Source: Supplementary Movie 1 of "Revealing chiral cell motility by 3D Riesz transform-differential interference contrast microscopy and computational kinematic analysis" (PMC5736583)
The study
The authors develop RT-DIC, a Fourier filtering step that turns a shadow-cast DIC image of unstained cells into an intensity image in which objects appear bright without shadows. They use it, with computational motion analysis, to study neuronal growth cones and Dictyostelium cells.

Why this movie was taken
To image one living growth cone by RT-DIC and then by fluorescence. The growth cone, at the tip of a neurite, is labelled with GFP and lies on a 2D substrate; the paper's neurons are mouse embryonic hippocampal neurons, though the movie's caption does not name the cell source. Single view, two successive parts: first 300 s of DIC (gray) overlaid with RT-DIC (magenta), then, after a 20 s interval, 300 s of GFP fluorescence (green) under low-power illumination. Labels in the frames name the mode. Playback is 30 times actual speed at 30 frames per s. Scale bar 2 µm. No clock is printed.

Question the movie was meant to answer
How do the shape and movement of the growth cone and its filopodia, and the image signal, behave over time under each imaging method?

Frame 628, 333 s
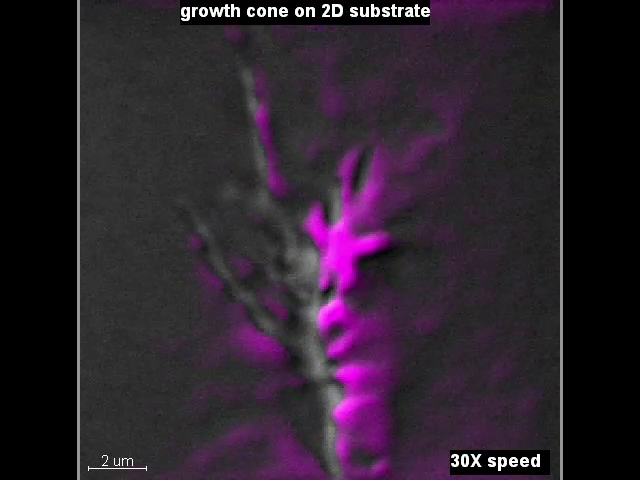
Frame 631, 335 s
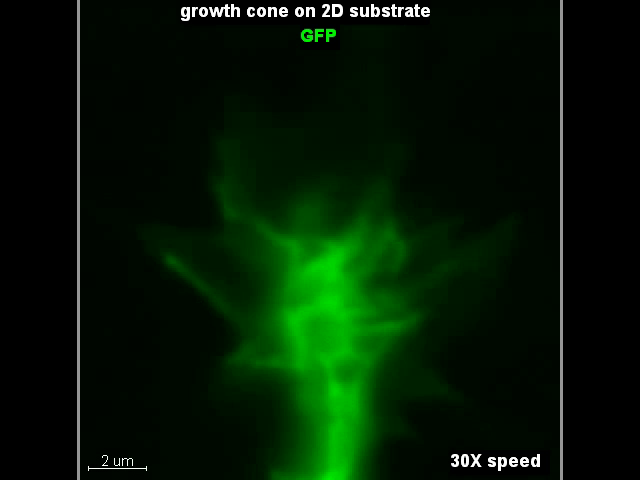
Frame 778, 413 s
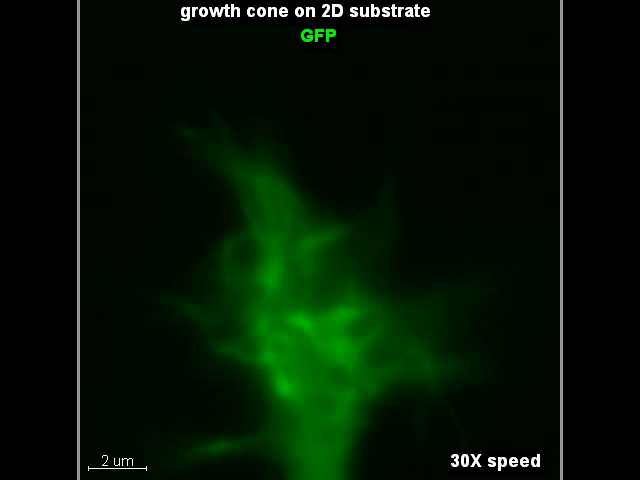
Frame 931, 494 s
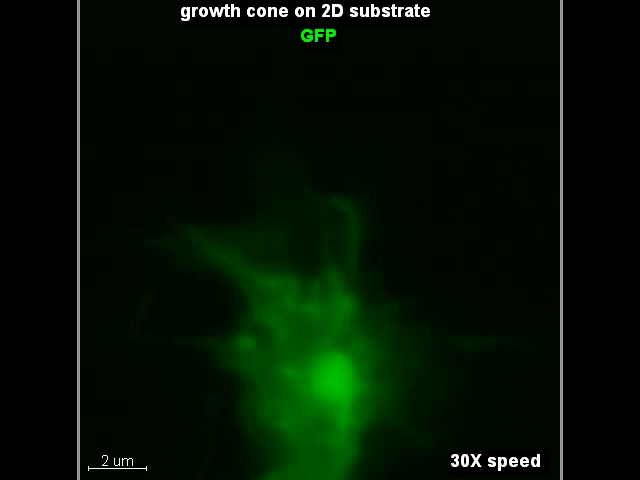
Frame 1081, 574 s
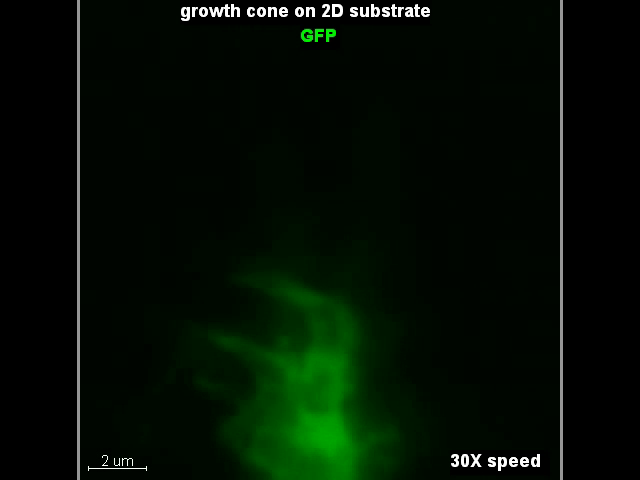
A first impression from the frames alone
Filopodial turnover seems to slow sharply in the GFP part: one process persists about 230 s, whereas filopodia in RT-DIC last tens of seconds. Seen: the spike at the veil corner (354 s) can be followed through 372, 389, 413, 443, 460, 494, 513, 549 and 574 s as it leans over and is carried back with the core, then becomes a hook by 584 s. In RT-DIC most distal filopodia appear, swing or vanish within about 10-40 s (0, 18, 53, 110, 134, 159, 230, 276 s). Inference: during whole-cone retraction the filopodia may be stabilised or arrested and simply towed, so the change involves turnover as well as position. Blue-light stress, lower actin turnover or a tension-stiffened bundle could each do this. Main confound: widefield GFP collects light through the depth, so a process that swings out of a thin DIC plane looks lost in RT-DIC but stays visible in GFP.

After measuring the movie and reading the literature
Growth-cone filopodia slow soon after GFP recording starts
In the one growth cone that could be measured (1 of 1), the finger-like filopodia and veils change shape at about half their earlier speed after the first 20-30 seconds of GFP recording, and the withdrawing cone then carries surviving processes, including one compound bundle, backwards; whether the light caused this was not tested.

What could not be tested comes first. Only one growth cone was recorded in GFP, with no unexposed control of equal length, no dose series and no reversed order. So cause and mechanism are inferred, and everything below concerns 1 of 1 cone.

The first reader saw one process last for minutes in the GFP part and proposed slower turnover. The process is there and its tip is carried back about 9 um. It is not one filopodium: it begins as the ribbed edge of a veil, ribs join, the tip splits, and a blurred stretch precedes the straight spike. Its duration is about 206 s, since frames appear to be 0.475 s apart (inference).

With one linking rule, filopodia swing at 0.92 deg/s in RT-DIC and 0.40 in GFP. Very long tracks are commoner in GFP, but median lifetimes differ little at a strict threshold. Images lose half their correlation in about 5-6 s and about 25 s respectively. Much of the lifetime gap may be optical, because DIC sees a thin slice. In another cone projected from 3D RT-DIC, some tracks also last minutes, although that cone moves at 0.61 deg/s.

The best control lies within GFP, where optics and label are constant. Drift-subtracted motion is 49 nm/s in the first 20 s and 27 from 33 s on; DIC gives 56. Correlation over 5.7 s rises from 0.63 to 0.84-0.92. Large early shape changes are visible by eye, and signal is brightest then.

Several measurements are weaker or go against this. Angular tracks show only 0.49 falling to 0.26-0.48. Short-lag correlation dips again at 98-112 s, nearly to its early level. At the coarse filter, early GFP already lies above every RT-DIC window. The unexposed 3D cone fluctuates between 0.44 and 0.82 deg/s by itself. New processes still appear late, so 'slowed' is right and 'arrested' is not.

The likeliest reading is a real slowing soon after GFP onset, probably from light damage. The authors already report prompt disorganisation and collapse, with stills of a second retracting cone. Blue-light neurite retraction and towing of filopodia in pull retraction are known. Spontaneous retraction remains possible. Actin stabilisation, lower turnover and tension cannot be separated. What is added is a rough time course of a known effect in one cell. A decisive test would time the fall in 3D RT-DIC under graded blue light, with unexposed cones alongside.

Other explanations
1. Spontaneous retraction or fluctuation unrelated to light (about 30%). For: growth cones collapse without added cues; the unexposed 3D cone varies 0.44-0.82 deg/s. Against: timing after the switch, and the second retracting GFP-imaged cone, which lacks an unexposed control too.
2. A single brief burst at GFP start, then ordinary calm (about 20%, overlaps with 1). For: early GFP is 20 s only. Against: later GFP median flow (27) is below the DIC 5th percentile (38), although the modes are not calibrated to each other.
3. Optical depth/contrast artefact alone (about 15%). For: some 3D-projected RT-DIC tracks last minutes (to 171 s middle threshold, 254 s loosest; residual fibres may contribute), so 2D DIC lifetimes are probably cut short; early GFP coarse correlation already lies above all RT-DIC windows. Against: the change inside GFP; projected 3D motion decorrelates faster than GFP (0.52 against 0.86 at about 5.7 s), in a different cell. It likely explains much of the lifetime gap.
4. Relay of filopodia (about 50%, for the long process only). For: ribs join, tip splits, middle stretch blurred. Against: the projecting structure never disappears.
5. Blur or bleaching mimics slowing (about 10%). Against: holds with coarse filtering; imposed warps are recovered about equally in early and late GFP.

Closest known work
Nearest: PMC5736583 (source, passages and Supplementary Fig. 3 opened): same movie, phototoxic collapse reported qualitatively. Left as new: a measured time course (about 20-30 s) in 1 cone, and the composite nature of the long process.
PMC3705140 (passages read): NG108-15 growth cone collapse. Same: in pull retraction, filopodia that do not fold or significantly merge are dragged behind; another variant collapses inward. Differs: cell line, LifeAct/EMTB labels, no label-free baseline; here ribs appear to merge.
PMC6890775 (passages read): a 473 nm spot causes N2a neurite retraction. Same: blue light and retraction. Differs: focused spot, 10 min scale, no filopodial speed in passages read.
PMC8718804 (passages read): low blue light alters PC3 motility; whole cells, not filopodia.
PMC9538341 (passages read): review of light/ROS control of actin.
PMC9068697 (passages read): cofilactin bundles in growth-cone filopodia typically stable for minutes, so minute-long persistence is not unusual.
PMC8960877 (not opened, abstract seen): filopodia rotate and twist.

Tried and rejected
The ~230 s persistence of one filopodium: rejected (clock about 12% long, composite process). Lifetimes alone as proof: rejected; the KM median depends on threshold and the modes sample depth differently. The first reader's 10-40 s for RT-DIC: fair for medians (14-19 s), but single tracks reach 84-222 s depending on threshold. 'Arrested': rejected, late processes still appear. Raw GFP frame differences: not used, they fall with bleaching. Angular kymograph as support for the within-GFP fall: weak (0.49 against 0.26-0.48); that fall rests on correlation and flow. Not run: a block-wise significance test allowing for serial correlation, and the same flow measure on Movie 3.

